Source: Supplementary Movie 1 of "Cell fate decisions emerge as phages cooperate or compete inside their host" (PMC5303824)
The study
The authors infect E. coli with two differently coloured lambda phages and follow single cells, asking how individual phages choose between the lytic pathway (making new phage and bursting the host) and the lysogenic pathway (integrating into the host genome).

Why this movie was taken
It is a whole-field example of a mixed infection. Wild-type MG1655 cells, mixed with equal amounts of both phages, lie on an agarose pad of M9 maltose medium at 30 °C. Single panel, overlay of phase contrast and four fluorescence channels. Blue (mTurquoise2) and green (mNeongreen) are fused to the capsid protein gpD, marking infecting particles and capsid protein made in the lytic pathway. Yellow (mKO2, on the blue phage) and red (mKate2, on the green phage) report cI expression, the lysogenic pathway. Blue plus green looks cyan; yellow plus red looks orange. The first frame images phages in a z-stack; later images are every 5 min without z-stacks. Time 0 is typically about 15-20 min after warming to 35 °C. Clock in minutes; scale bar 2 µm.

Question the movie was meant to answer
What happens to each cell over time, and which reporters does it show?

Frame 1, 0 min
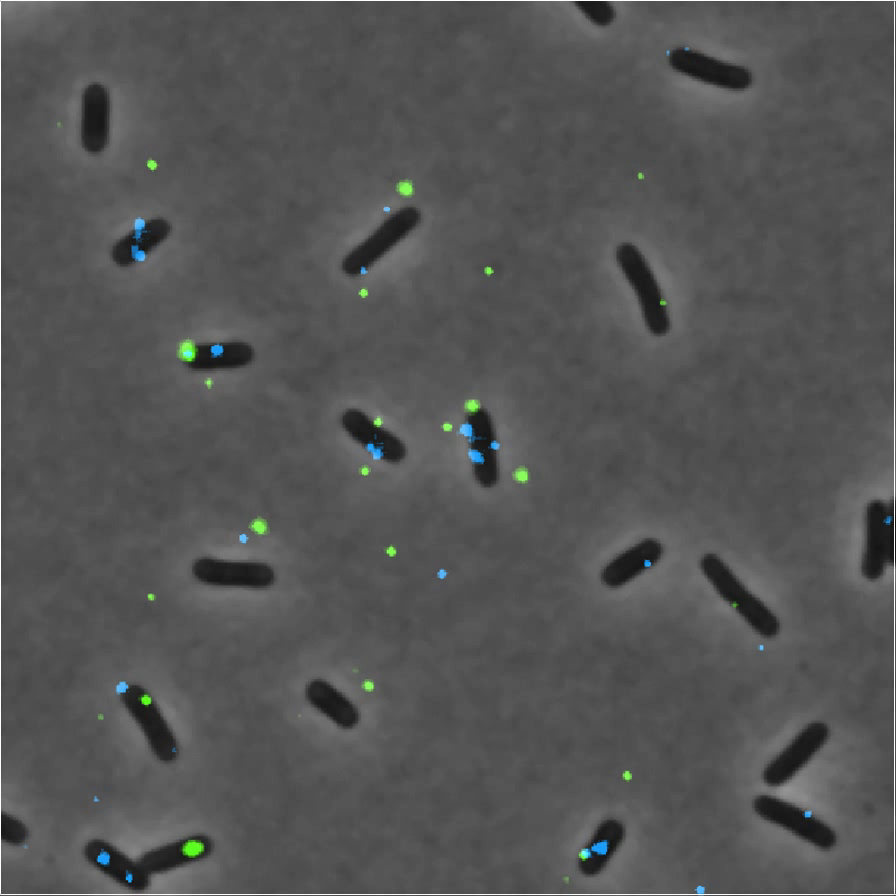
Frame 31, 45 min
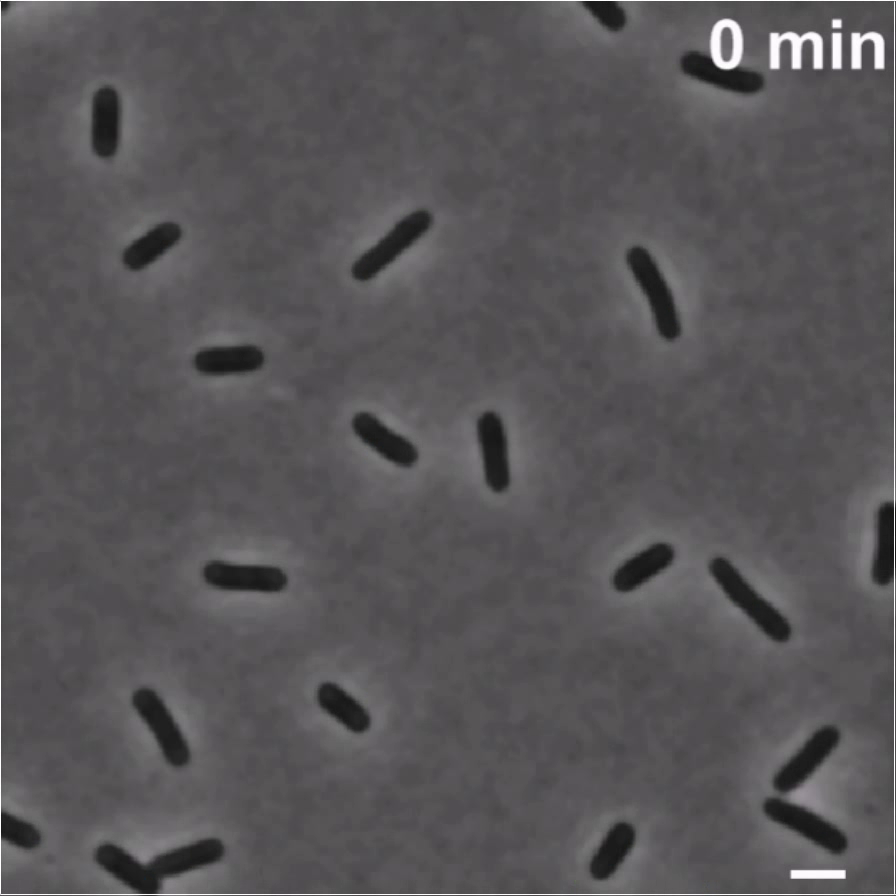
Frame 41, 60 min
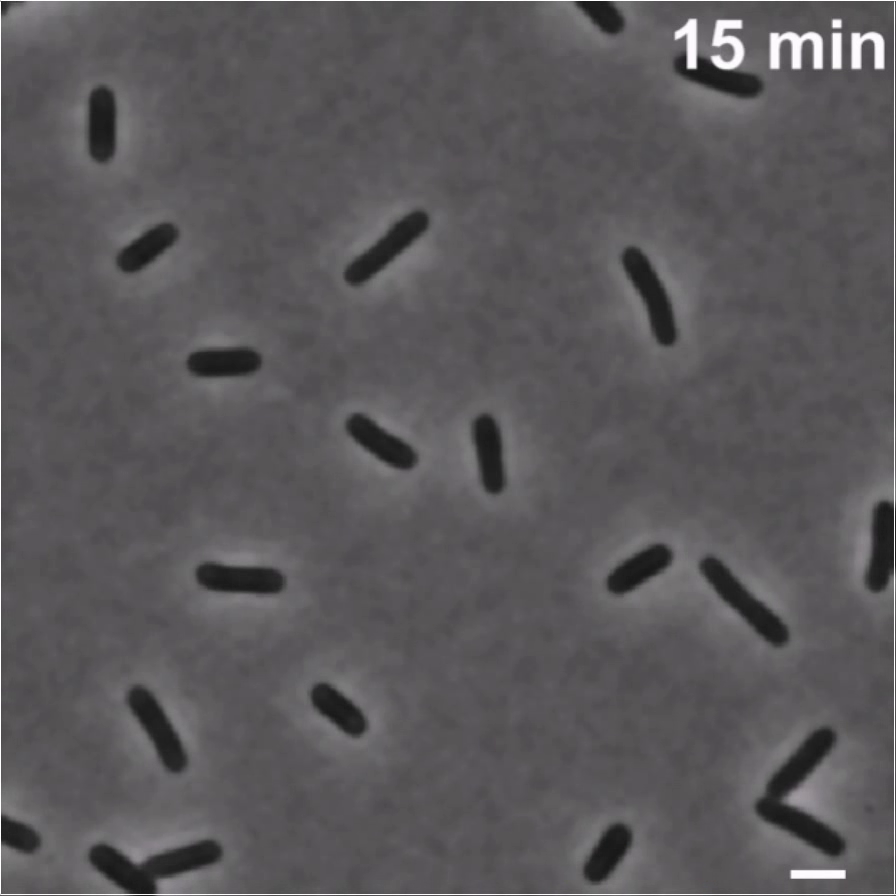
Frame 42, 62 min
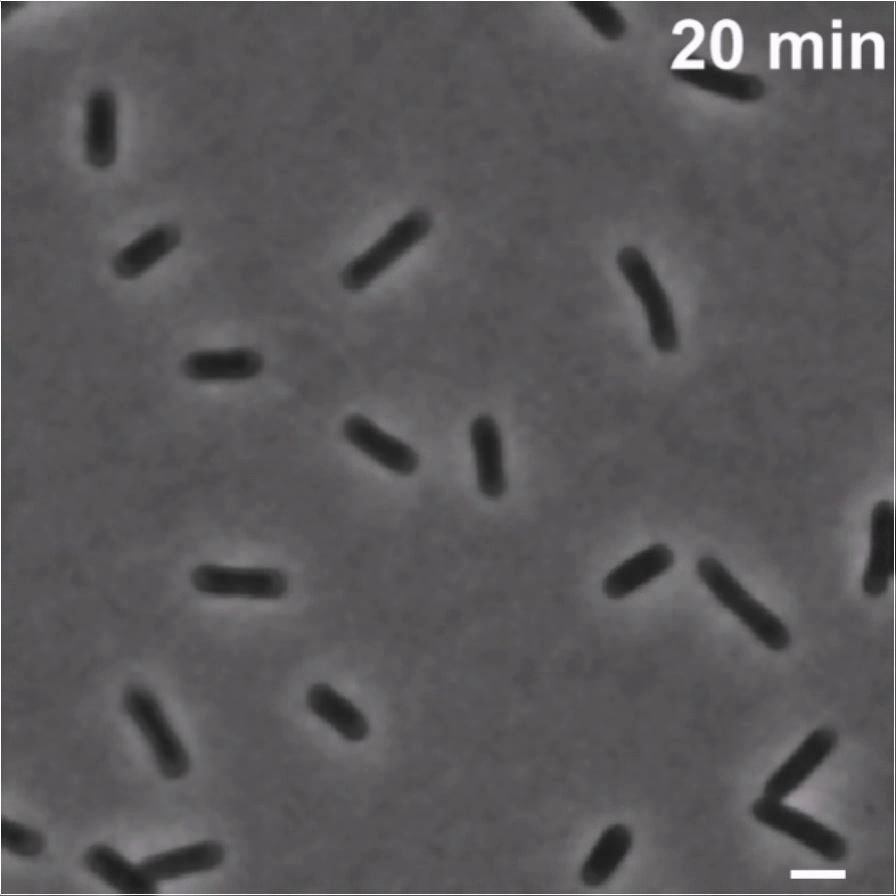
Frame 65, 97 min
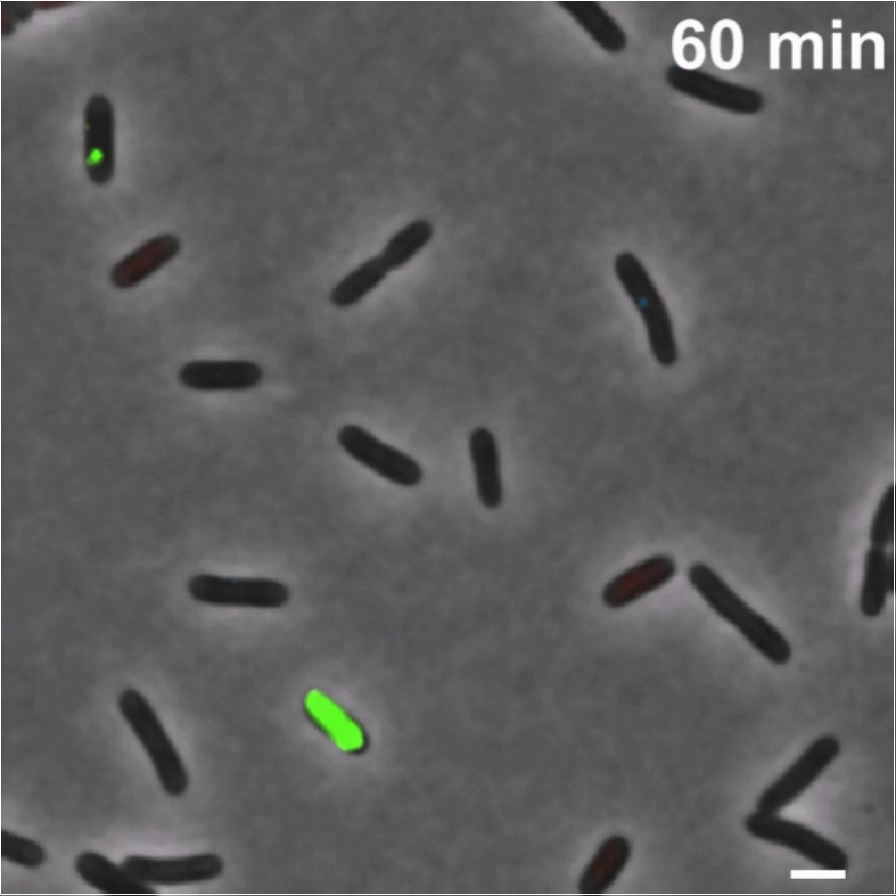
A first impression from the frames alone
The three cells that switch on mKate2 first carried mainly or only mTurquoise2 capsids, the colour of the other phage. At 0 min the strong mKate2 founder shows one mTurquoise2 spot, the upper-left cell several mTurquoise2 spots and no clear mNeongreen, and the lower-edge cell mainly mTurquoise2 with a small second signal. mKate2 belongs to the mNeongreen phage, yet these three cells show it by about 40-55 min on the clock. The upper-left cell adds mKO2 at about 90 min, the strong family only in some members from about 190 min, and the lower-edge cell never visibly does. The reverse mismatch also occurs: the bent rod had an mNeongreen particle and became mTurquoise2-lytic. Infection by unseen or later-arriving mNeongreen phages is possible, but three of three in one direction suggests something systematic. Candidates are mNeongreen capsids that detach after ejection, poor ejection from stably bound mTurquoise2 particles, or imperfect colour matching between capsid and genome in the stocks. If any holds, capsid counts would misassign phage dose.

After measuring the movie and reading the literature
Virus coat colour sometimes mismatches the later reporter
Two of the three early red cells carried visible particles of only the other virus, the third carried both colours, and the mismatch occurs in both directions, as expected from the unseen ("dark") and failed infections that the authors already measured.

The decisive test, watching a capsid leave or arrive, cannot be run: particles are shown in one z-stack snapshot only. What follows concerns 17 cells in one field.

A particle stuck to a cell does not guarantee that its DNA is inside, and a bare cell may already be infected. The first reader saw this in three cells and suspected a colour-specific fault.

Two of the three hold up. The founder of the strong red family carries one mTurquoise2 particle and the upper-left cell two clusters, with no green above 4 grey levels. The lower-edge cell carries an obvious mNeongreen particle, so its red needs no special cause. Two later red cells also carry both colours. Red without a green capsid is therefore 2 of 5 scorable red cells.

There is no visible direction. Green-phage reporters lack a green capsid in 4 of 10 cells, blue-phage reporters a blue capsid in 3 of 7. Changing the attachment distance from 4 to 30 px never reveals a bias, though only B, I and the bent rod stay mismatched throughout. The sample is too small to exclude a slight one.

Choosing early red cells probably helped create the one-way look. Red came before yellow in 4 of 4 cells that became dual, and mKate2 matures faster and is exposed longer. This is inference and incomplete: the founder family's yellow lags by 150 min, C and F redden later than yellow-only cells turn yellow, and the paper's quantified lysogen does not show red first. Crosstalk is not the source of early red, because yellow-only cells stay nearly free of it.

The paper already measures both halves of the mismatch. 'Dark' infections, where the particle is sheared off before imaging, average 19.1%; 'failed' ones average 21.5%. They are plotted by colour, used to predict fates in Fig. 2a, and failed infection is separated from domination with tagged DNA in Fig. 5. Single-phage controls show little red from blue phage beyond the crosstalk trend, apart from one outlier, arguing against swapped genomes. Phage P1 shows similar rates.

In other movies, three display no particles; in a fourth, one of two selected cells shows a blue particle followed by green lysis, weak support.

Seen: the snapshot, reporter timing and counts. Untested: whether missing green particles detached, arrived late or were too dim. The reader's detachment idea is right in kind, the proposed systematic bias is not supported, and the dose problem was already treated by the authors.

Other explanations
1. Late arrival from nearby free particles, or a dim particle hidden by display clipping: about 15% together. For: free particles in the field; A, L and H have one within about 20-30 px. Against for B and I: none within 30 px. Untested: raw stacks unavailable, later frames lack z-stacks.

2. Green capsids detach more readily: about 5%. Dark bars about 20% green versus 18% blue (read from plot); here 4/10 versus 3/7. Small bias not excluded.

3. Poor ejection from mTurquoise2 particles: about 3% as cause. For: failed bar about 24% blue versus 18% green. Against: only 1 of 10 blue-carrying cells here lacks a blue-phage reporter versus 3 of 7 for green, and failed blue ejection cannot itself make mKate2.

4. Capsid-genome colour mismatch: about 2%. Pure blue infections (N=128) show red close to the crosstalk trend, with one clear outlier (Supplementary Fig. 2e); stocks were purified separately, then mixed.

5. Yellow-to-red crosstalk: rejected for early red. Red precedes yellow by 40 min in B; yellow-only D and O show red excess of 5 or less.

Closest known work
PMC5303824 (opened): same experiment; defines, measures and corrects for dark and failed infections of both colours. Left over: only the listing of individual cells in this field.

PMC8546580 (opened): phage P1; failed 17-22%, dark 16-23%, attributed mainly to phages falling off after injection, and stated to be similar to lambda. Other phage, one capsid colour.

PMC5300877 (opened): lambda with labelled DNA; no text matching dark, failed or detach.

PMC2873970 (guessed identifier for the earlier single-phage study): not in the open collection, so not used.

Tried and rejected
Repeated-frame check (frames 1-30 identical); search for dim green near B and I (max 4, while the same measure finds green on C, E, F, G, J, K, Q); crosstalk as source of early red; direction test over 17 cells, and over seven attachment distances; four other movies. Against my reading: red-first is not universal (Supplementary Fig. 2c), I's yellow lag is too long for maturation alone, and A, L, H and J depend on the attachment or spot threshold. Not possible: raw z-stacks, repeated early particle imaging. Excluded: field-edge cells and G (many particles, no growth or reporter). O and P lineages judged by eye; display-scaled, compressed overlay.

